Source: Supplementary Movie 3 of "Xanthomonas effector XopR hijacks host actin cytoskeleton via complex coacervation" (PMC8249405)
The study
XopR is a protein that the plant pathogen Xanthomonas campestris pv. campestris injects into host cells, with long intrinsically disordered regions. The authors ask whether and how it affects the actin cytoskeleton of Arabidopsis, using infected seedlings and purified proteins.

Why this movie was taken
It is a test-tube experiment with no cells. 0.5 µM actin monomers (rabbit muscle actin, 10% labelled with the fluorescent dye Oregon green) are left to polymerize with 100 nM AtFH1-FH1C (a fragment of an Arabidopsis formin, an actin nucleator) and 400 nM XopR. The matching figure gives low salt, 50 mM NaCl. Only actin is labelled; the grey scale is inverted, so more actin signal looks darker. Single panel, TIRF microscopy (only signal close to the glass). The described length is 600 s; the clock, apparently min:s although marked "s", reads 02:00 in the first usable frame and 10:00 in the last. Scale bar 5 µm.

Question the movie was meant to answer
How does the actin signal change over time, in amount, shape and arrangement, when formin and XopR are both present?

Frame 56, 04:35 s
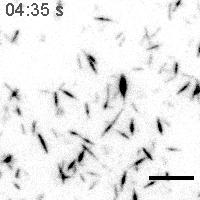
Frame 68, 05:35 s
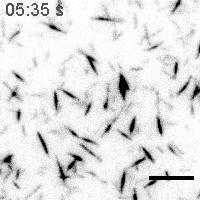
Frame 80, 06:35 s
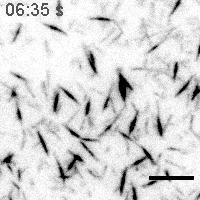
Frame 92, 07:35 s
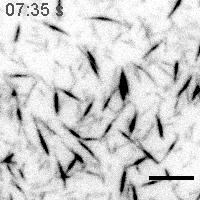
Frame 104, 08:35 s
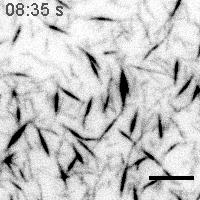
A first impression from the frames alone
A side arm reopens repeatedly from the same place, so two bundles keep their identity inside one spindle. Seen: an arm opens at an acute angle from the upper end at 04:15–04:30, folds by 04:35, opens again about 05:45–06:40 and folds by about 06:50–07:00. A smaller shoulder on the same flank is visible around 08:35 and again at 09:35, possibly a third, partial opening. Inference: the bundles have not intermixed like liquid droplets. They share a hinge at one end and zip reversibly along their length. This fits exchangeable crosslinks between stiff cores, though which protein provides them is unknown.

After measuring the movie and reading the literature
Large actin spindle splits and recloses twice
In one test-tube movie of actin, a plant formin and the bacterial protein XopR, a side bundle on the largest actin spindle swung out, folded back, swung out again about a minute later from nearly the same place and folded back once more, so this spindle did not behave like a simple fully mixed drop.

What cannot be settled comes first. Whether the two parts mix inside, and what links them, needs two colours or FRAP; this movie has one colour and a clipped core. The claim covers 1 spindle and 2 openings; the third claimed opening is not confirmed.

Actin polymerizing with formin and XopR at low salt makes tapered spindles that the authors liken to liquid bundles. A simple drop that has merged should not come apart along a seam. The largest spindle here does, twice. It appears where a small spindle had pivoted until frame 45, one frame after a larger one was seen beside it. A prong opens at its upper right flank in frames 50-55, disappears within one 5-s frame, and reopens in 70-81 before closing over 82-83. The flank reaches 6-8 px and then 8-10 px from the axis, against 3.5-5 px in most closed frames between. The tip returns to within about 3 px, on an arm about 2.0 instead of 1.5 um long. Drift is negligible and frames are not repeated.

Does the arm fold in? I re-ran the body-edge test at six settings. At one representative setting the body edge goes from 18 to 24 deg at the first closure, back to 19-20 in 12 of 12 frames of the second opening, then to 23 after closure. So 2 of 2 closures and 1 of 2 openings behave as folding and peeling. The first opening does not: that arm may have landed or grown in place. Other evidence is weak or adverse: area jumps 16 px at the second opening, and its normal frame-to-frame scatter (sd 7.8 px) is too large to prove that the first closure conserves area. The clipped signal also rises on the second opening and falls after it.

The strongest rival is two tethered spindles that overlap and pivot; many spindles here pivot, and the edge test does not exclude it. A second, upper-left spindle looks two-lobed by eye, but an automatic shape score did not separate it from ordinary spindles, so I do not count it as a repeat.

Fig. 5h prints one opening, at 240 s between closed panels, without comment. The nearest paper opened describes actin zippering into Y shapes that stay stable, with bundling not reversed. What remains new is repeated spontaneous reopening and reclosing in one spindle. The key filamin paper could not be read, so novelty is provisional. Exchangeable links, stiff cores and XopR as the linker are untested; a viscous, slowly relaxing drop could look the same over 2.5 minutes. Two-colour bundles, unclipped data and counts over many spindles would decide.

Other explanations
1) Two independently tethered spindles overlapping in projection and pivoting, without zipping (about 23%). For: spindles here pivot and jump in angle about fixed points (e.g. B at 39, 42, 52-54). Body narrowing on opening would also follow if an overlapped spindle swings away, so a check does not exclude this. Against: arm on one side only, at two preferred positions, hinged at its end.
2) Separate bundles landing and leaving (about 12%). For: no narrowing at opening 1; area +16 px at opening 2; a spindle arrives at frame 44 and a dark body flashes beside the core at 102. Against: body widens at 2 of 2 closures; similar tip and hinge; persistent shoulder.
3) Arm leaving the TIRF field (about 3%). Against: body widens as it vanishes; perfect-focus system.
4) Drift, repeated frames or display scaling (about 2%). Against: a check. A field-wide flow pulse at the switches is not excluded: spindle D and others also turn at 69-70 and 82-83, but the orientation measure is noisy.

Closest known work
Nearest opened: PMC4556452 (passages). Same: actin bundling by zippering into Y shapes with various linkers. Differs: filaments anchored on pillars, the Y shape described as stable, Mg bundling not reversed on Mg removal. What is left as new: repeated spontaneous reopening and reclosing, on one tapered actin spindle.
PMC8249405 (source, passages and figures): same body, described as liquid-like tactoid; reopening not described.
PMC9479110 (passages): fascin zippers filaments in TIRF; no reopening in the passages read.
PMC10367440 (passages): MAP65 droplets fuse while liquid, fail to merge when aged; microtubule tactoids.
PMC13205108 (passages): PRC1 microtubule tactoids with crosslinker exchange half-times of about 20 s.
PMC11322001 (passages): peptide-DNA tactoids and bundles of bundles.
Weirich 2017 PNAS (filamin droplets), the most relevant tactoid paper, was not found in the search and not opened; known only through checks.

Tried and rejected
Core mass balance by intensity: clipped, unusable. Whole-object area as proof of folding: withdrawn as weak evidence after the null (closed-frame steps sd 7.8 px). Row-wise body width while open: includes the arm. Automatic polar open/closed call: missed 50, 79 and 80 and gave a false open at 121. Solidity score for repeats: does not separate the two-lobed spindle from unbranched B or neighbour-contaminated p, and failed for q, so the second spindle stays a by-eye lead. Third opening: not separable from the steady shoulder. Synchrony with other spindles: inconclusive.

